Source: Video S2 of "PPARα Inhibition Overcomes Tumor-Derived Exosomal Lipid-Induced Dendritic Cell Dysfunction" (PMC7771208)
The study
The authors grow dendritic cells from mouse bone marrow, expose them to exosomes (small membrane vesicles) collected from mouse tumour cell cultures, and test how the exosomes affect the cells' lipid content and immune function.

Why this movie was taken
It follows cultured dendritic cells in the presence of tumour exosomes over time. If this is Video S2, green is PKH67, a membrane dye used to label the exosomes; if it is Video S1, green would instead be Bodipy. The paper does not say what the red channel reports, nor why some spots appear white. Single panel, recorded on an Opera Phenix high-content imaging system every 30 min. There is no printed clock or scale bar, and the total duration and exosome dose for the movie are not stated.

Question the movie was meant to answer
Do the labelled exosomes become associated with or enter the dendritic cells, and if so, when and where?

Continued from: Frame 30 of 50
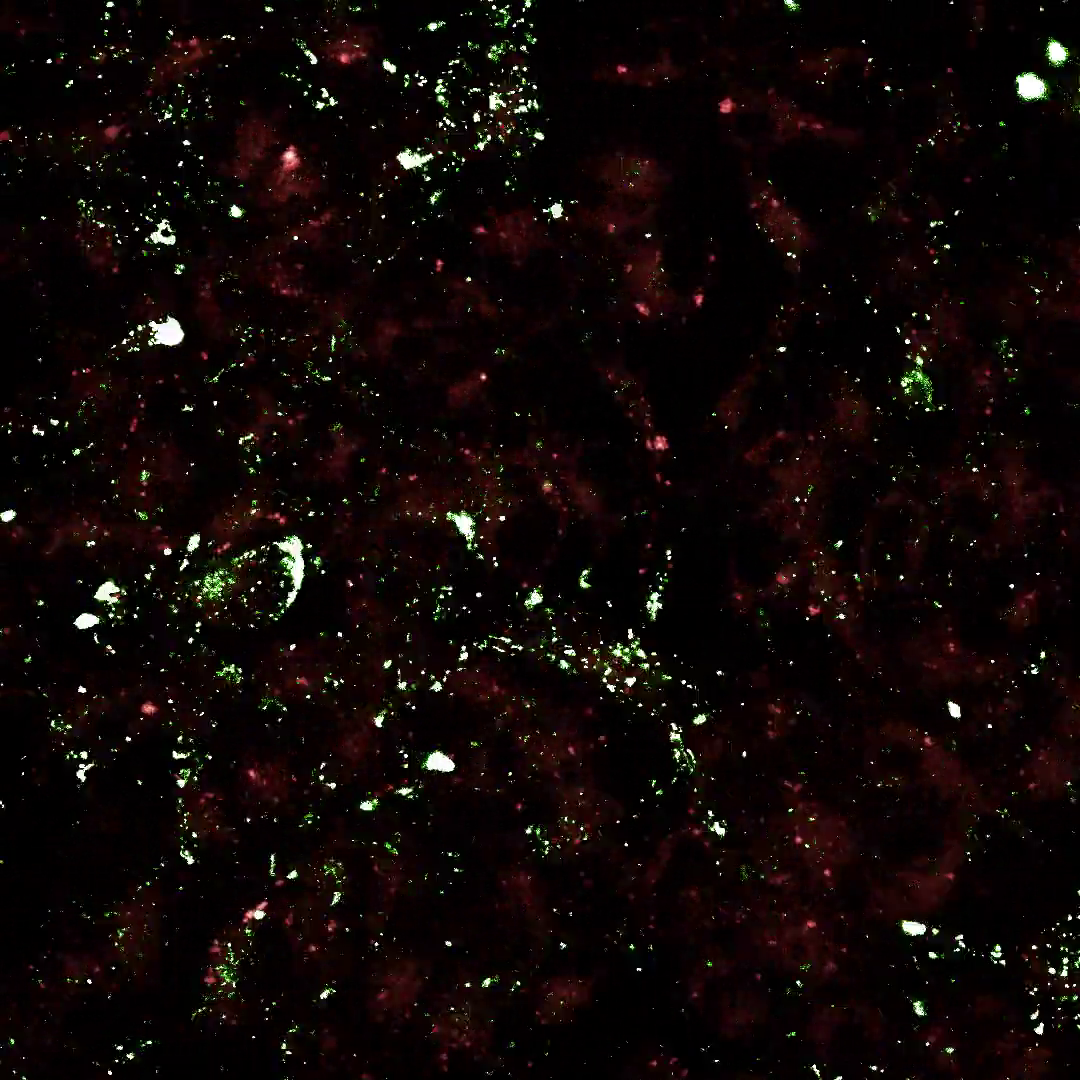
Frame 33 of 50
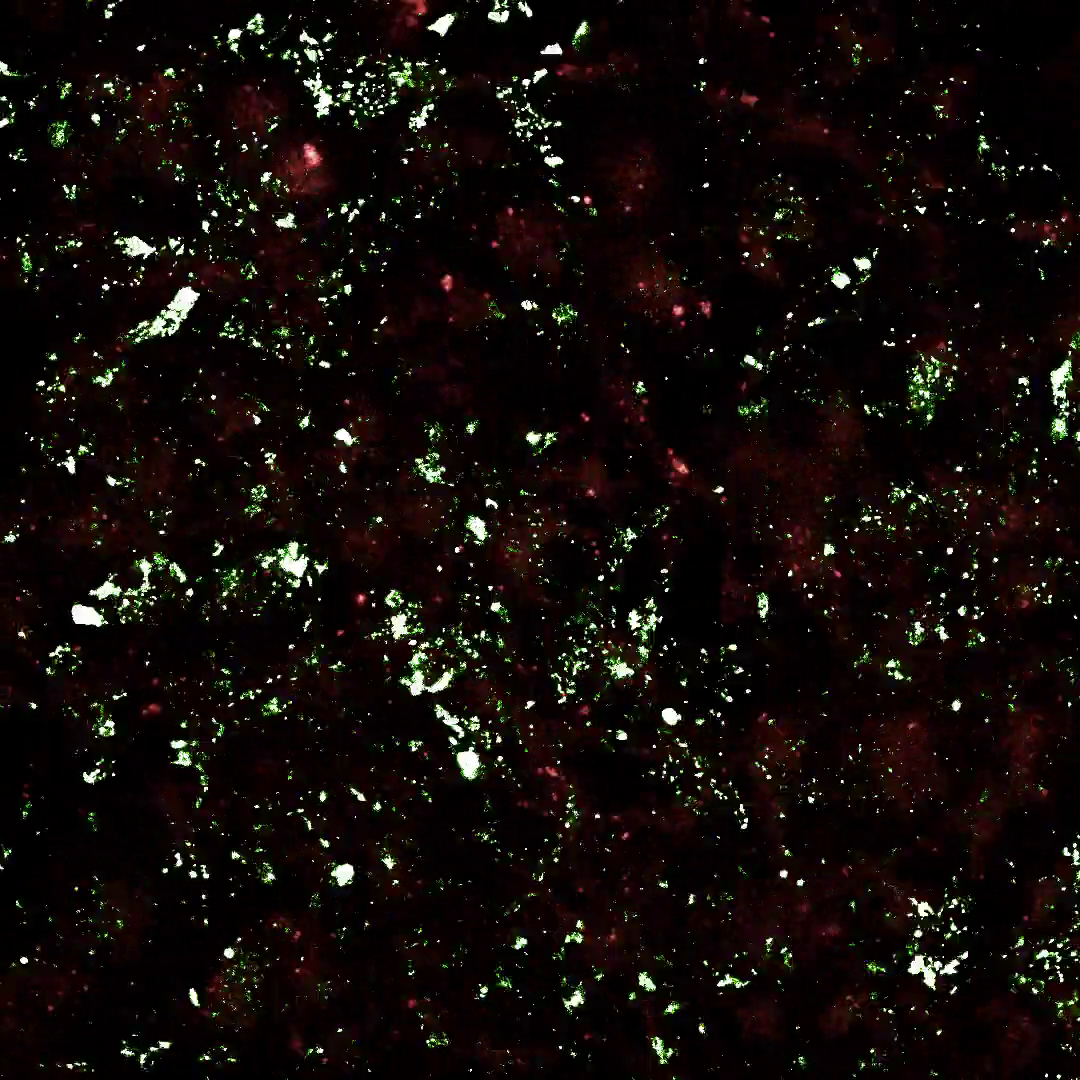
Label-bearing dendritic cells mainly rearrange their PKH67 cargo between 14.5 and 16 hours. In the persistent left-side cell, the marginal crescent shortens within half an hour and gathers into a compact clump at one end, while the granular patch across the nucleus-like area stays but fades. Membrane retraction, or clustering of bound vesicles or endosomes, could do this; the label's coherence again favours stable association without proving entry. Beside it, puncta spread into a chain from a solid deposit, perhaps along a neighbouring cell's process.

The compact mass I described at upper left gives way to scattered specks by 15 hours, then a tailed mass that lengthens into a streak, so a motile, reshaping carrier seems likelier than an inert aggregate. In mid-field, the arms break up into separate clusters, and a new string approaches the lasting deposit.

PKH67 rises across the field mostly in the last half hour, while second-marker detail weakens. Focus could again explain much of this, so a burst of uptake is not established.

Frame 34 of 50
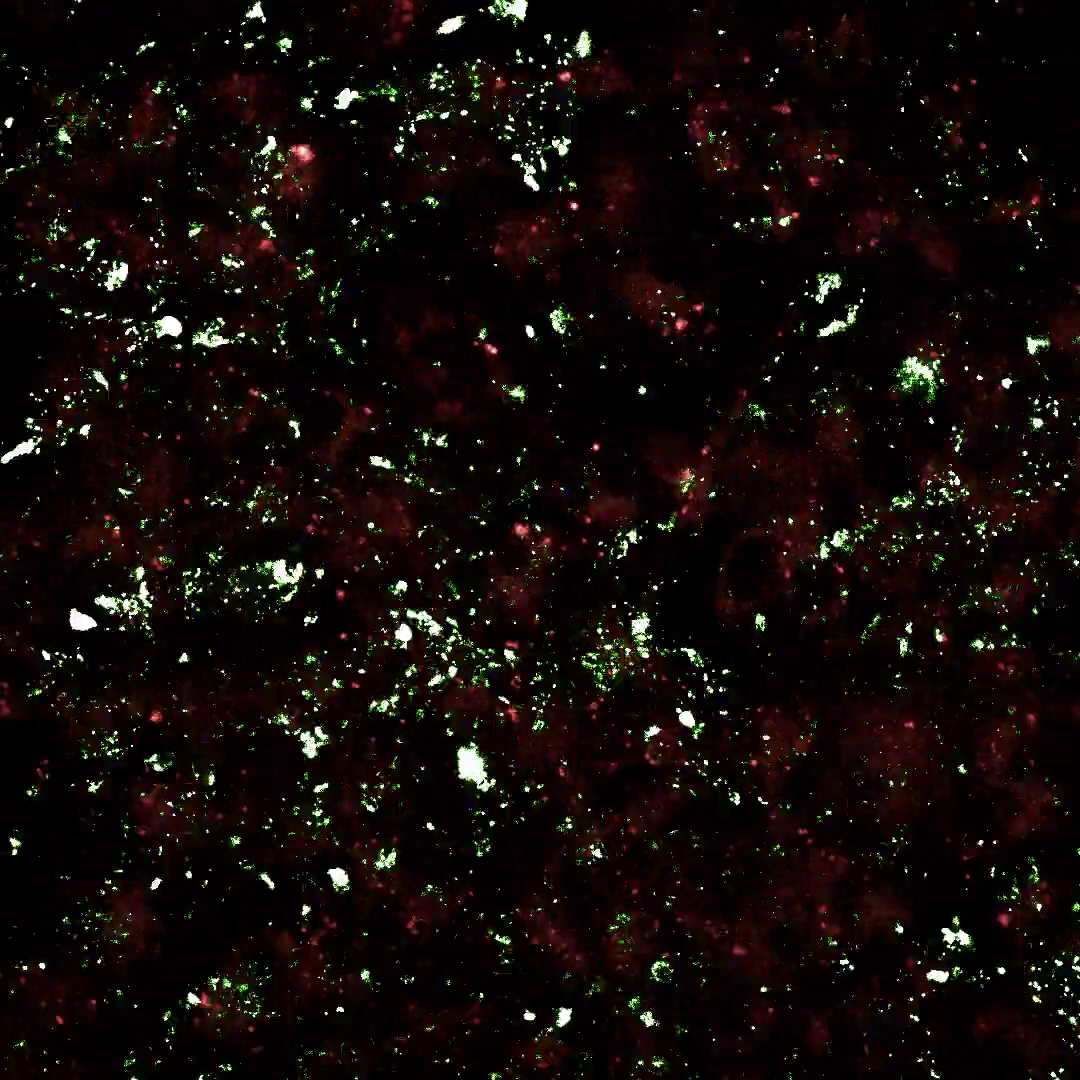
Label-bearing dendritic cells keep rearranging their PKH67 cargo between 16 and 16.5 hours, with no sign of a new burst of uptake. Fine specks thin out in places as the second marker brightens again, which fits a focal part to the last rise. Label-bearing area falls only by about a seventh, however, although the second marker recovers almost fully, so part of that rise may be a real gain on or around the cells.

At upper left, the streak is replaced by a compact, solid body beside a granular patch. A carrier cell may have rounded up, but an aggregate separating from a labelled cell would look similar, so my preference for a motile carrier is less secure. The persistent left-side cell keeps its clump and scattered puncta, while the neighbouring chain shortens, probably as a process retracts.

In mid-field, curved clusters break into separate clumps. The string approaching the lasting deposit is no longer distinct, and the deposit looks larger and rougher; the two may have merged, perhaps drawn together by a cell. Membrane-bound or endosomal label could follow these movements, so entry remains unproven.

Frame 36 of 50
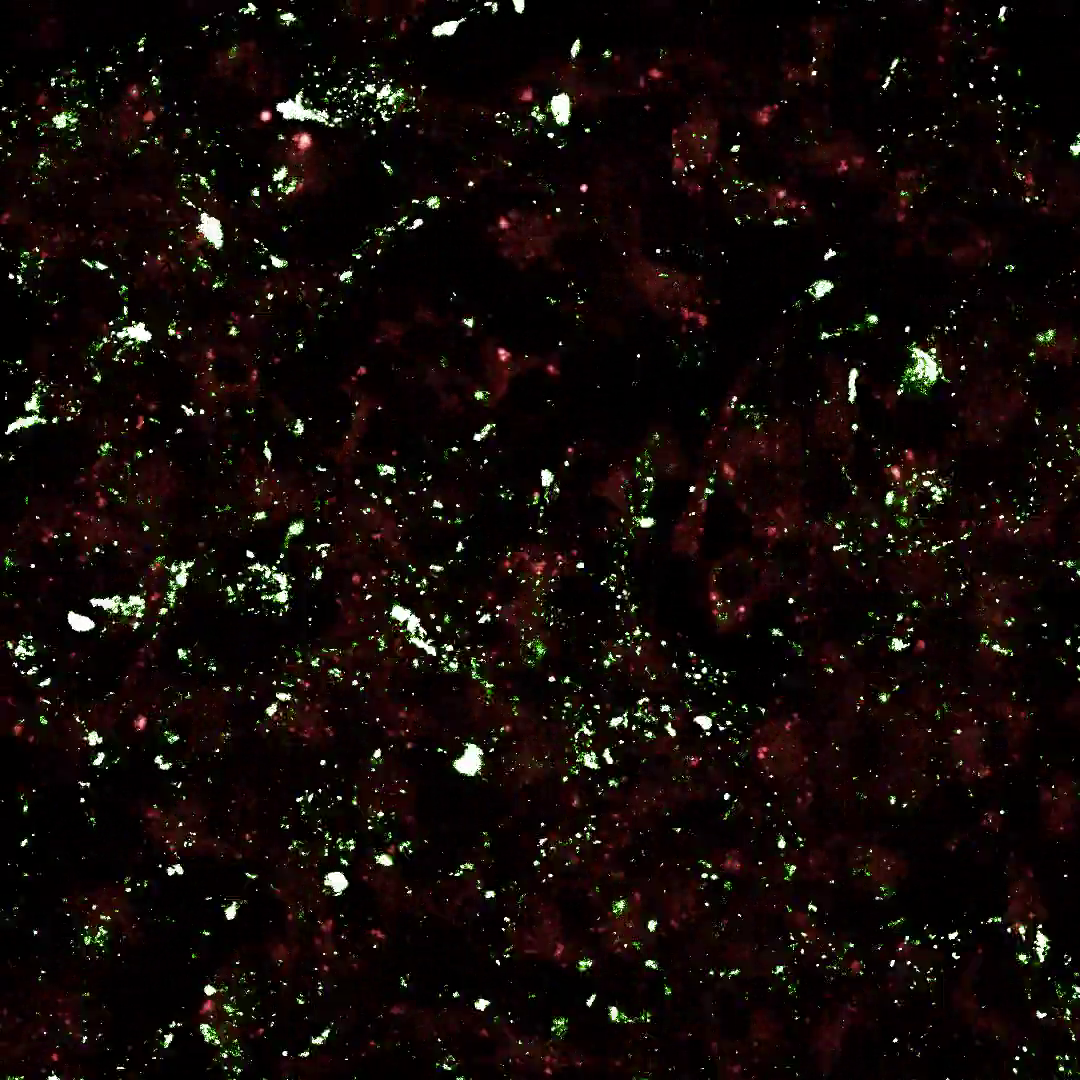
Label-bearing dendritic cells continue to remodel and carry their PKH67 cargo between 16.5 and 17.5 hours, without a clear overall gain. At upper left, the compact body is gone within half an hour and only a granular patch stays nearby, so the body was probably a mobile cell or a loose aggregate. Near the upper margin, a separate loaded group draws together: scattered puncta and a dense body become one wedge, granular over most of its length and dense at the end facing the left side, which shifts outward during the hour. That coordinated change suggests a polarising carrier cell, although an adherent aggregate joined to a labelled cell could produce the same shape.

Below it, faint puncta line up within half an hour and then form a clear oblique string beside a cytoplasm-poor gap, probably along an extending process or cell edge. The persistent left-side cell draws its puncta into a tighter patch, while the solid deposit beside its neighbour barely moves. In mid-field, a string touches the lasting deposit and is gone half an hour later, leaving it more compact; it may have been pulled in or retracted.

A granular patch toward the right stays in place throughout, consistent with stable retention. None of this separates endosomal from surface-bound label.

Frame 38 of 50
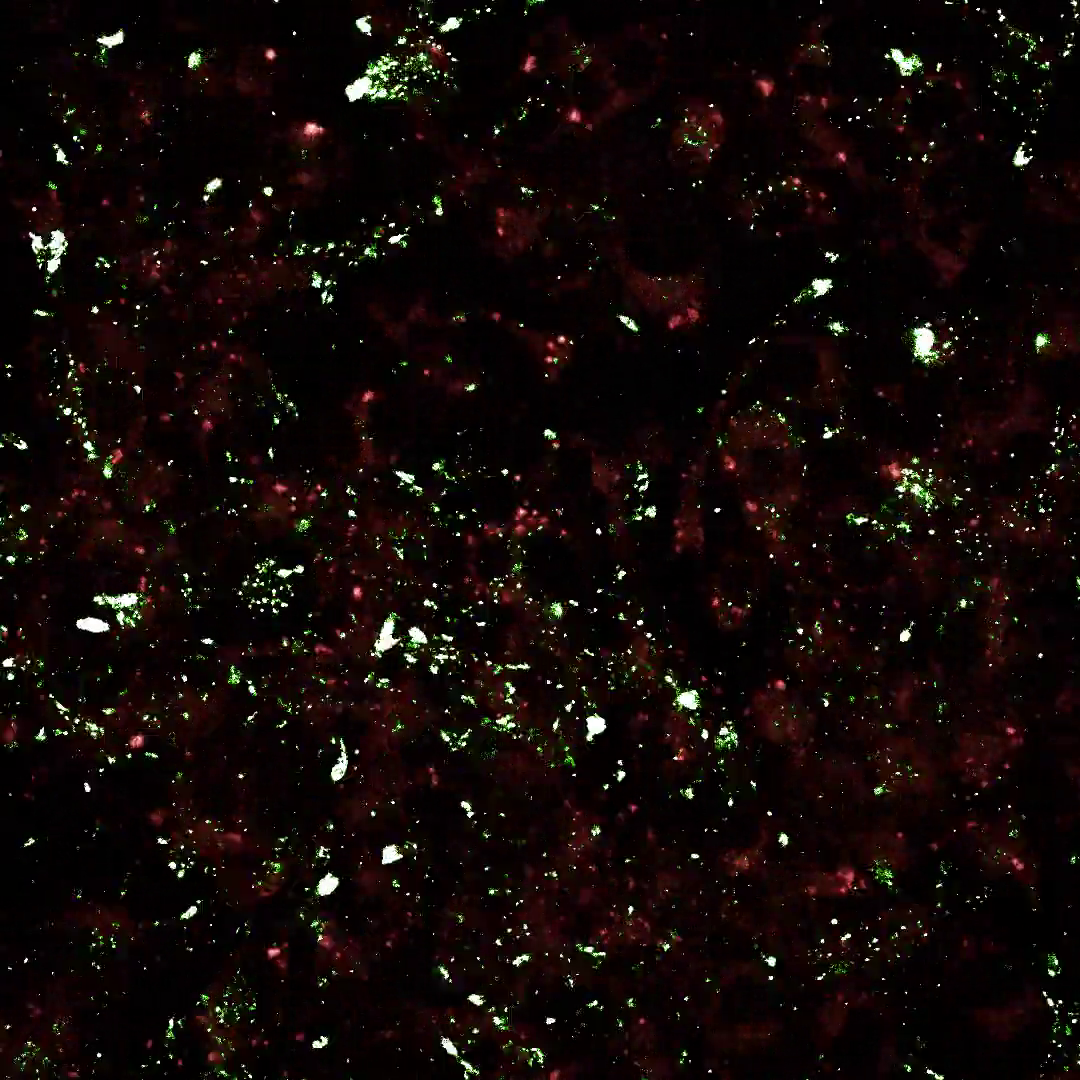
Label-bearing dendritic cells keep carrying and repacking PKH67 cargo between 17.5 and 18.5 hours, with no overall gain. Near the upper margin, the wedge's dense end moves inward within half an hour, back to about where a dense body lay at 16.5 hours, and then stays. Its granular part arches around second-marker cytoplasm and then compacts against the dense end. The group therefore swings back and forth rather than migrating steadily, as a cell extending and retracting while attached would; the arch around cytoplasm favours a loaded cell over a free aggregate. The oblique string below persists, supporting a process or cell edge.

The left-side cell loses its short extension, and its puncta become a rounded group of distinct spots. That suits endosomes in a retracting cell, but not exclusively. Toward the right, one loaded patch condenses into a solid body, perhaps through cell rounding or vesicle clustering, while another below it remains granular.

The large mid-field deposit vanishes in the last half hour and cannot be matched to the new bodies nearby. Detachment, transport or focus is likelier than such rapid degradation, and its permanence is now doubtful. Entry remains unproven.

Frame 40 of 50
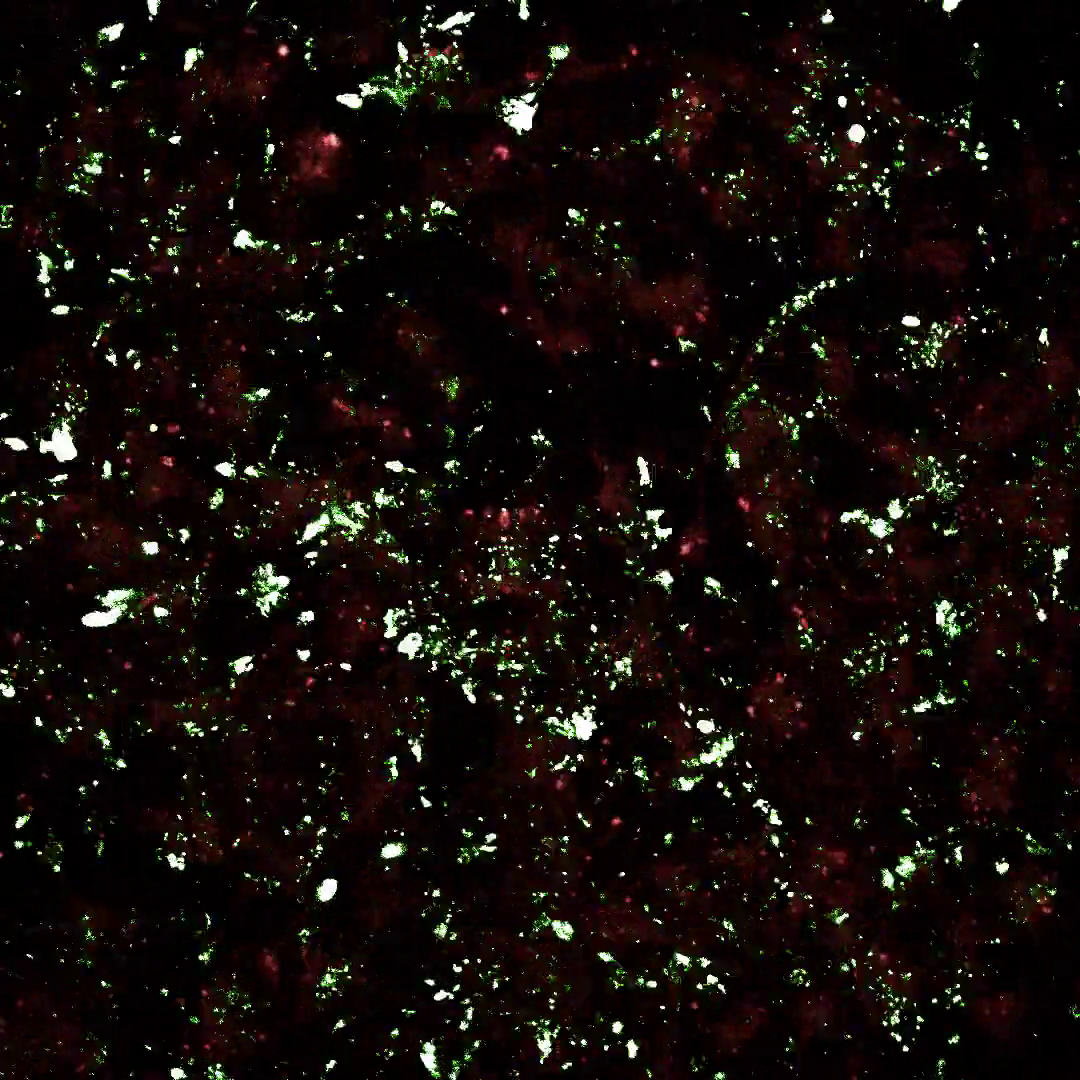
Label-bearing dendritic cells keep redistributing PKH67 cargo between 18.5 and 19.5 hours. The clearest sequence is right of centre: puncta concentrated near the tip of a long, curved process first form a string, then line much of it toward the broader cytoplasm. The second marker outlines this process at 19 hours, so the label follows a real cell extension. Membrane flow or endosomal transport toward the body could do this, as could fresh capture along its length.

The left-side cell's distinct spots draw into a compact cluster, probably by endosomal clustering or cell contraction. Farther right, the solid body elongates, then gives way to a granular patch, so a rounded cell respreading is likelier than one inert aggregate; a smaller body beside it was already separate half an hour earlier. Near the upper margin, the carrier keeps its dense end and its granular part surrounds second-marker cytoplasm, but it hardly moves.

Label rises field-wide mainly in the last half hour as the second marker dims, so focus may contribute. Association looks stronger; entry remains unproven.

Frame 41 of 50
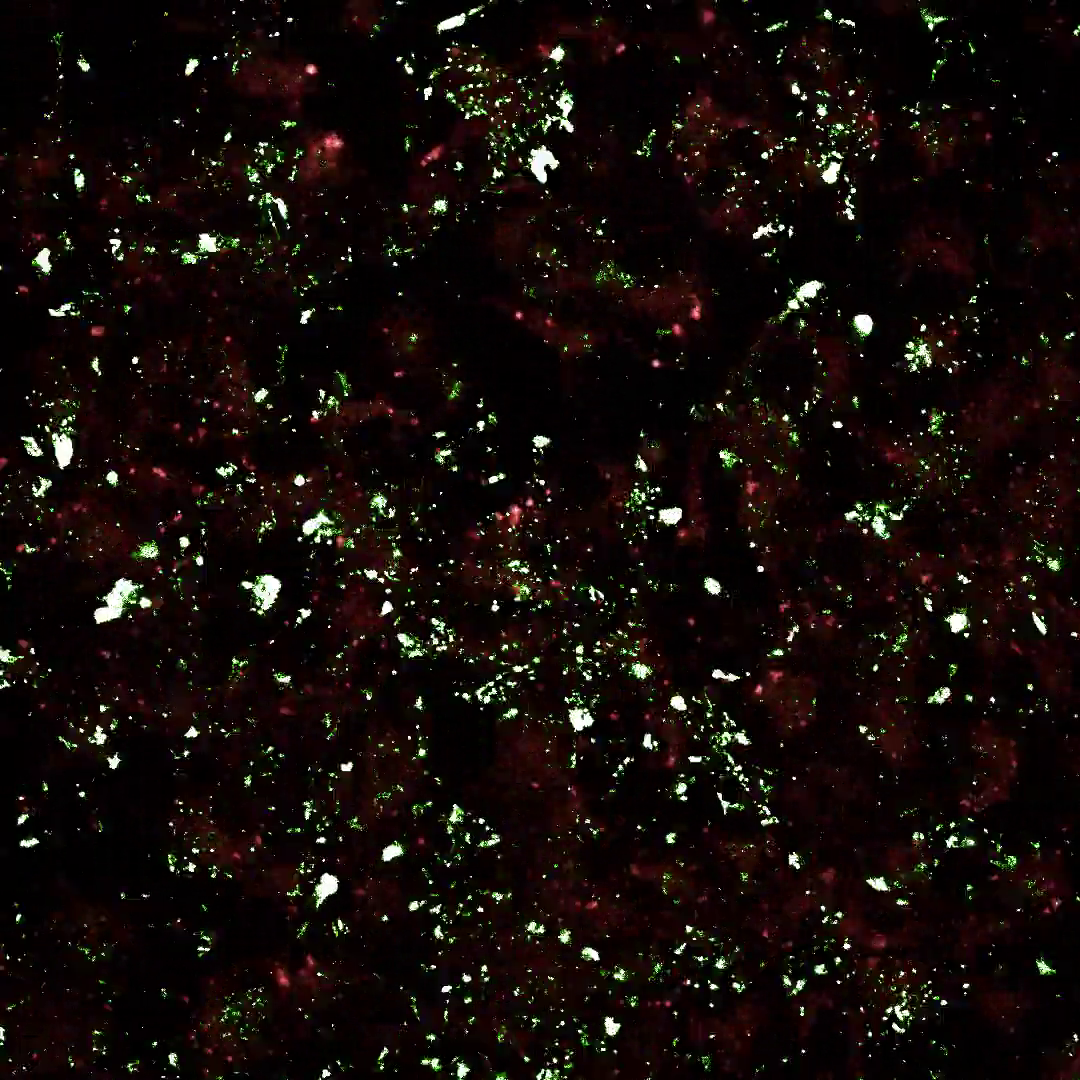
Label-bearing dendritic cells repack their PKH67 cargo between 19.5 and 20 hours, some drawing it together and others spreading it. On the long process right of centre, the string largely disappears and a compact body appears near the former tip. The cargo may have gathered there as the process retracted or changed focus, so I can no longer favour steady transport from tip to cell body.

Near the upper margin, the carrier's wedge and dense end are gone, and a broad granular patch lies farther along, over second-marker cytoplasm and next to a solid body that was already close by. The carrier probably moved and spread, distributing endosomes or bound vesicles over a wider area, though a second loaded cell could contribute. On the left, an angular cluster loses its arms and two neighbouring groups become nearly solid. One of these is the left-side cell's former cluster of spots; the other is the solid deposit fusing with the granular patch beside it. Both changes fit loaded cells contracting with their cargo.

The second marker's puncta remain mostly separate from PKH67. Cell association persists, but neither new uptake nor entry can be established.

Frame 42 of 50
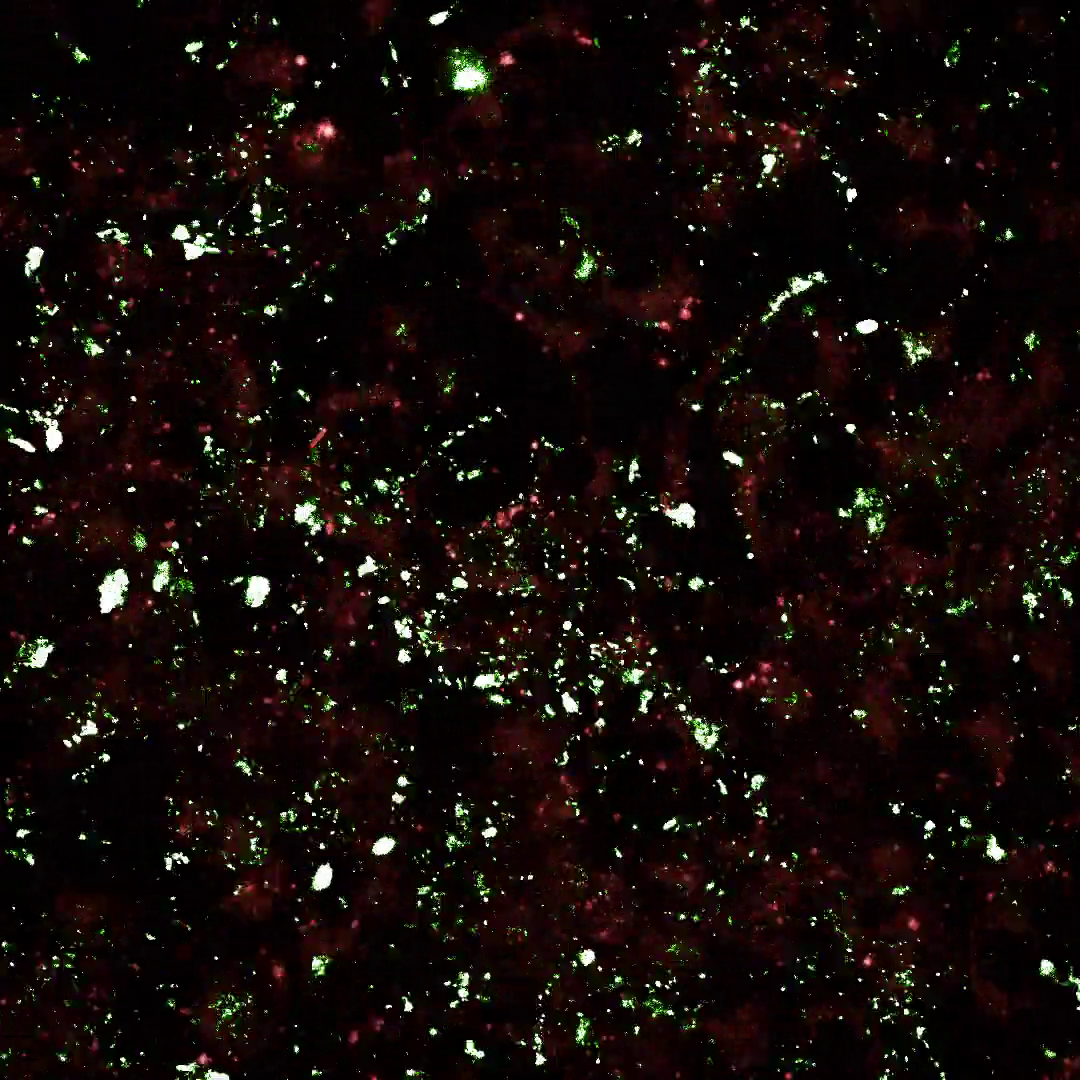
Label-bearing dendritic cells keep contracting and re-extending between 20 and 20.5 hours, repacking PKH67 cargo without a clear field-wide gain. Near the upper margin, the broad granular patch and its neighbouring solid body give way to one dense body with a granular halo. The spread carrier has probably rounded up, drawing endosomes or bound vesicles together, although the solid body could have left separately.

On the right-hand process, the compact body stretches back into a string along the former curve. The process or its cargo therefore probably shortened only briefly, if the earlier loss was not focal, and this back-and-forth argues against one-way delivery to the cell body. Below mid-field, a branching array of puncta is replaced by a compact cluster, as expected if a cell withdraws its processes.

On the left, the two large bodies become smoother and more compact while staying in place. Because one of them condensed from the left-side cell's separate puncta, it is probably a rounded, heavily loaded cell; the other may be a cell that has drawn in an aggregate. Nothing here shows whether such rounding is reversible or a sign of damage. Entry remains unproven.

